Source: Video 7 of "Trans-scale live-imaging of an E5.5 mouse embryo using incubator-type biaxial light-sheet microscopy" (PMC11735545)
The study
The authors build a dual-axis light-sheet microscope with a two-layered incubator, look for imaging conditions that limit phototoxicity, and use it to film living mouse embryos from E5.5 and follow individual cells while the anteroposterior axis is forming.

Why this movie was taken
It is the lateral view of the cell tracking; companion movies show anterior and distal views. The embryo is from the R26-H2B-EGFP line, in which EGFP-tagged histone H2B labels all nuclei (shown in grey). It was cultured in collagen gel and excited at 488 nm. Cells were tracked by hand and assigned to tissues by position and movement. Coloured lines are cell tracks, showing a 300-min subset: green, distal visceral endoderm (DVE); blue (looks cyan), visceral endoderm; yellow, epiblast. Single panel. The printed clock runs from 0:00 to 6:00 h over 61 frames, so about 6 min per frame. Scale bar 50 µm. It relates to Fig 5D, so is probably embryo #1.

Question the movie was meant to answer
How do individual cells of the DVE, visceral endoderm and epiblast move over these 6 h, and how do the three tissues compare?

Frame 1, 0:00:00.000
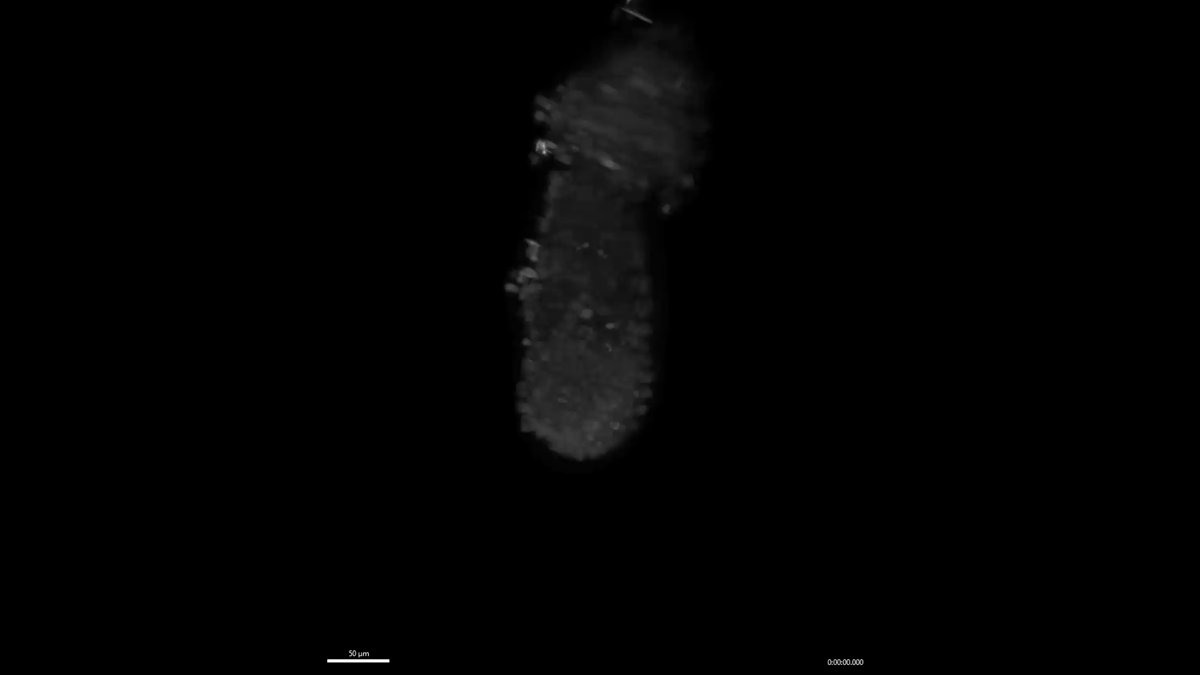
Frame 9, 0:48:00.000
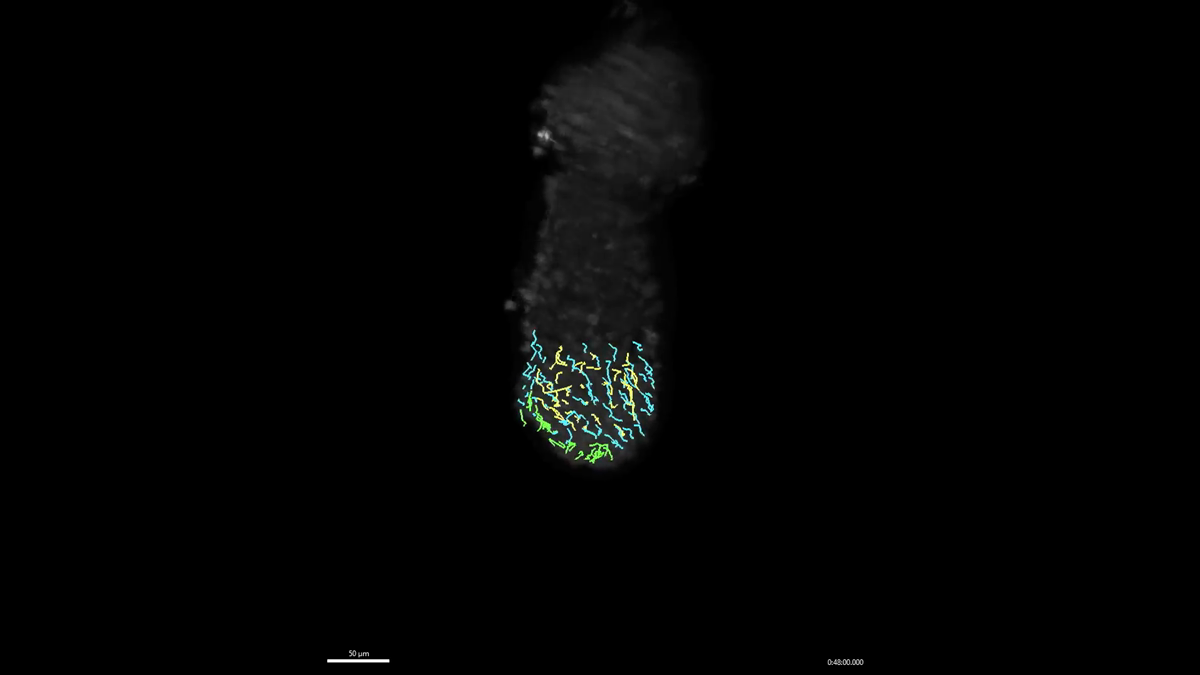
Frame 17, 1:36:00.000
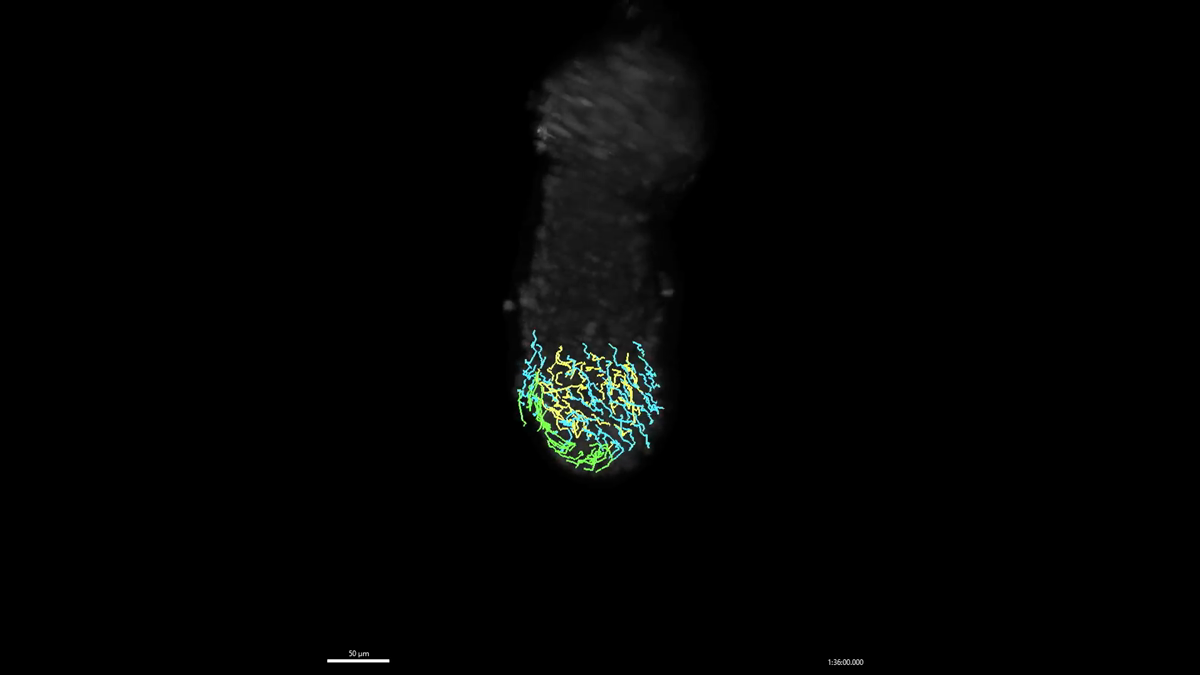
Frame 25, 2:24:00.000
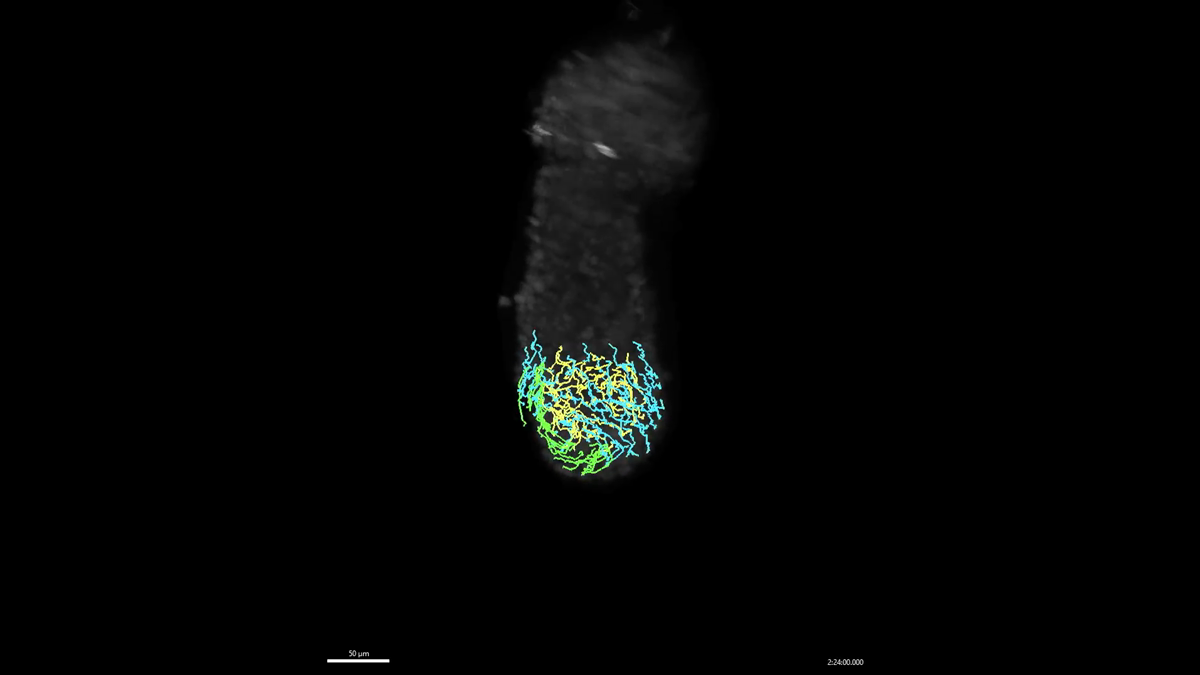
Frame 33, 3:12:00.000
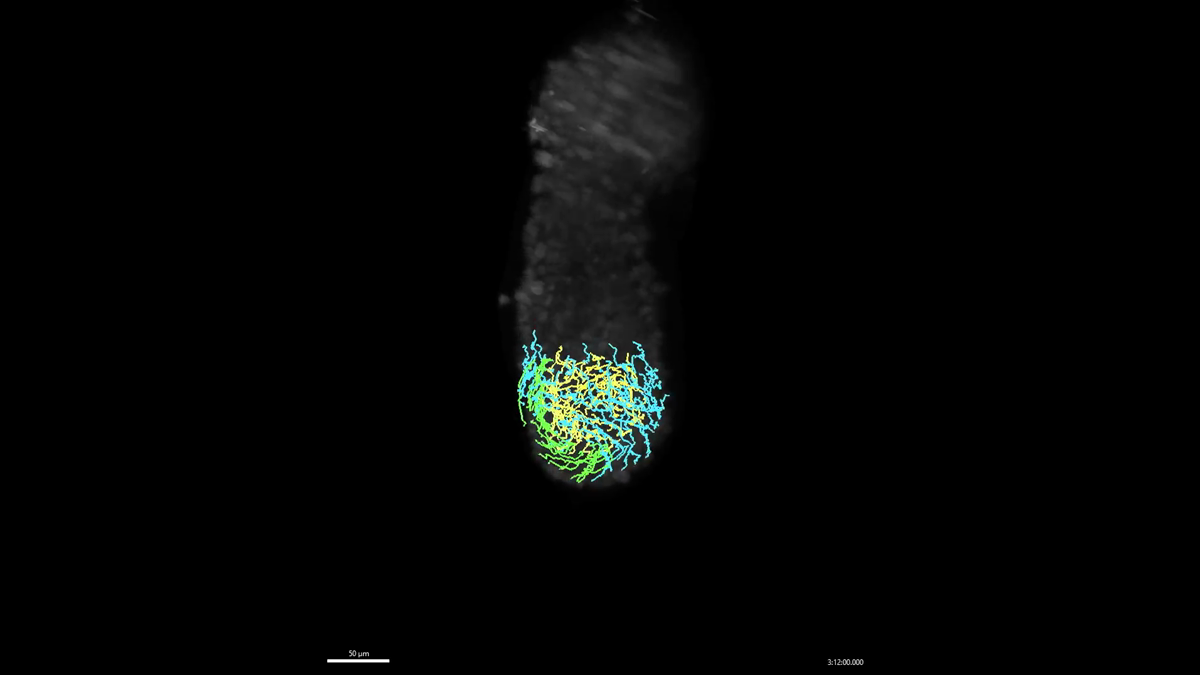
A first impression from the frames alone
The distal half widens in the plane of DVE migration and bulges mainly opposite the DVE. Seen: the distal half grows visibly wider in this lateral view, and the flank opposite the DVE bulges outward from about 2:40. Known: in other embryos the DVE first moves along the short transverse axis, and later remodelling aligns the anteroposterior axis with the long one. Inference: the film may catch the start of that remodelling during migration rather than after it. Growth, flattening in the gel or rotation about the long axis could also widen the profile.

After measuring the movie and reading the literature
Embryo widens everywhere, more sideways than front-to-back
In the one embryo measured, the lower half does get wider while its signalling cells migrate, but it widens more in the view at right angles, so this looks like overall growth and not a stretch along the future head-to-tail axis.

What could not be tested comes first. Ellipses fitted to three-dimensional nuclei, a clean measure of rotation and a second healthy embryo were all unavailable. Everything below concerns one embryo.

The mouse egg cylinder is roughly round in cross-section when the distal visceral endoderm (DVE) leaves the tip and moves up one side. From background knowledge, that side lies first near the short transverse axis, and later reshaping makes front-to-back the long one. The first reader asked whether reshaping starts during migration.

The widening is real. The lateral view grows 13-15% over 6 h in Video 7 and in the track-free Video 3, which by shape appears to be the same embryo. Frame-to-frame noise is about 0.6 px.

The proposed reading fails the two-dimensional test the reader named. The anterior view should have stayed constant or narrowed; it widened about twice as much, 25-28% in Video 8 and 24-27% in Video 3. The distal view, which includes extraembryonic tissue, agrees: 14% near the DVE direction, 18-22% across it. That is 3 of 3 comparisons, all of one embryo. At 5 of 6 levels the anterior view widens more; near the tip it does not.

The bulge is ambiguous. In the lab frame the flank opposite the DVE moves mainly in the first 2 h, and after 2:42 the DVE side moves outward. Relative to the embryo's own, noisy axis, the opposite half is clearly wider at 2.7 h (96 against 78 px) and 4.5 h (99 against 84), as the reader saw, but nearly even by 5.8 h (97 against 91).

The best explanation is overall enlargement, which the source paper reports as continuous growth and plots as rising volume in 3 of 3 embryos (Fig 5H). Its cause is untested here. Neither rotation nor flattening alone would make both views widen. A laser-damaged embryo widens only about 5-9% in the same time, but its starting stage is unknown, so it is a weak control.

One lead remains. The lateral-to-anterior ratio falls from 1.05 to 0.95 by 3 h and returns to about 1.0 by 15 h. This could be brief left-right elongation. It could equally be rotation: distal surface texture drifted sideways, and the ectoplacental azimuth shifted 13 degrees by 6 h and 38 by 12 h. The damaged embryo's ratio also drifts, by about 3% at 6 h and 7% at 20 h. I therefore score it low.

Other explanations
1) Remodelling that lengthens the anteroposterior transverse axis during migration (first reader): about 3% for 0-6 h. The refuting test was run in 1 embryo and came out against it: the anterior view grew 24-28% and the ratio fell. The decisive test, ellipses fitted to 3D nuclei, could not be run because no 3D data were available. For it: half-widths lopsided away from the DVE at 2.7-4.5 h and lateral widening at least equal near the tip.
2) Rotation about the long axis. It cannot make both views widen, so it is not the main cause, but it may produce some or all of the ratio change (about 45%). For: distal surface texture ran about 20-33 px beyond the outline midline in both views by 4.5-6 h; ectoplacental-cone azimuth went 40.6 (0 h), 35.6 (4.5 h), 27.1 (6 h), 12.1 (9 h), 2.8 (12 h), 31.5 degrees (15 h). Against: little flow in the extraembryonic region, jumping distal traces, and azimuth taken from shrinking offsets.
3) Flattening in gel: predicts one view widening and the other not; not seen. About 3%.
4) Display brightening or drawn tracks: rejected as main cause, since scaled thresholds and the track-free Video 3 agree; may add a few percent to fixed-threshold values.
5) Settling or swelling at the start of filming: about 30% as a contributor. In Video 3 both views widen about 6-7% in the first hour. In Video 5 the first hour shows a slight narrowing, which does not support it.

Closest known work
Nearest opened paper: PMC11735545 (source). Same: growth of this embryo, plotted as volume. Different: no direction-resolved width. What is left as new is only the size of widening in each view and the ratio change, in one embryo. 
PMC4216468 (AVE migration review, keyword reading): its references list Perea-Gomez et al. 2004, "Initiation of gastrulation in the mouse embryo is preceded by an apparent shift in the orientation of the anterior-posterior axis". That paper and Mesnard et al. were not opened; from background knowledge they describe the AVE first near the short transverse axis, then realignment with the long one. They are leads, not tests. 
PMC8826647 (ex vivo culture E4.5-E6.0, keyword reading): passages seen give cell aspect ratios, not transverse embryo axes. 
PMC3704669 (light-sheet imaging at gastrulation, keyword reading): no transverse-axis measure in the passages seen. 
PMC1978209 and PMC3060820 (keyword reading): no match for short/long axis.

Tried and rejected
Texture-flow tracking for rotation recovered a synthetic shift exactly, but distal traces jumped, so rotation is unresolved; a first version crashed. Video 9 ellipse fits include extraembryonic tissue and are supporting only. Video 4 sections widen 145.0 to 180.2 px (left, +24%) and 164.2 to 182.0 px (right, +11%) by 5.8 h, but the plane may not be fixed relative to the embryo. My earlier statement that the two flanks gain similar amounts held only for the endpoints; the intermediate times show lopsidedness and are now reported. Missing tests that could not be run: 3D nuclear ellipses, clean rotation measurement, a second healthy embryo.

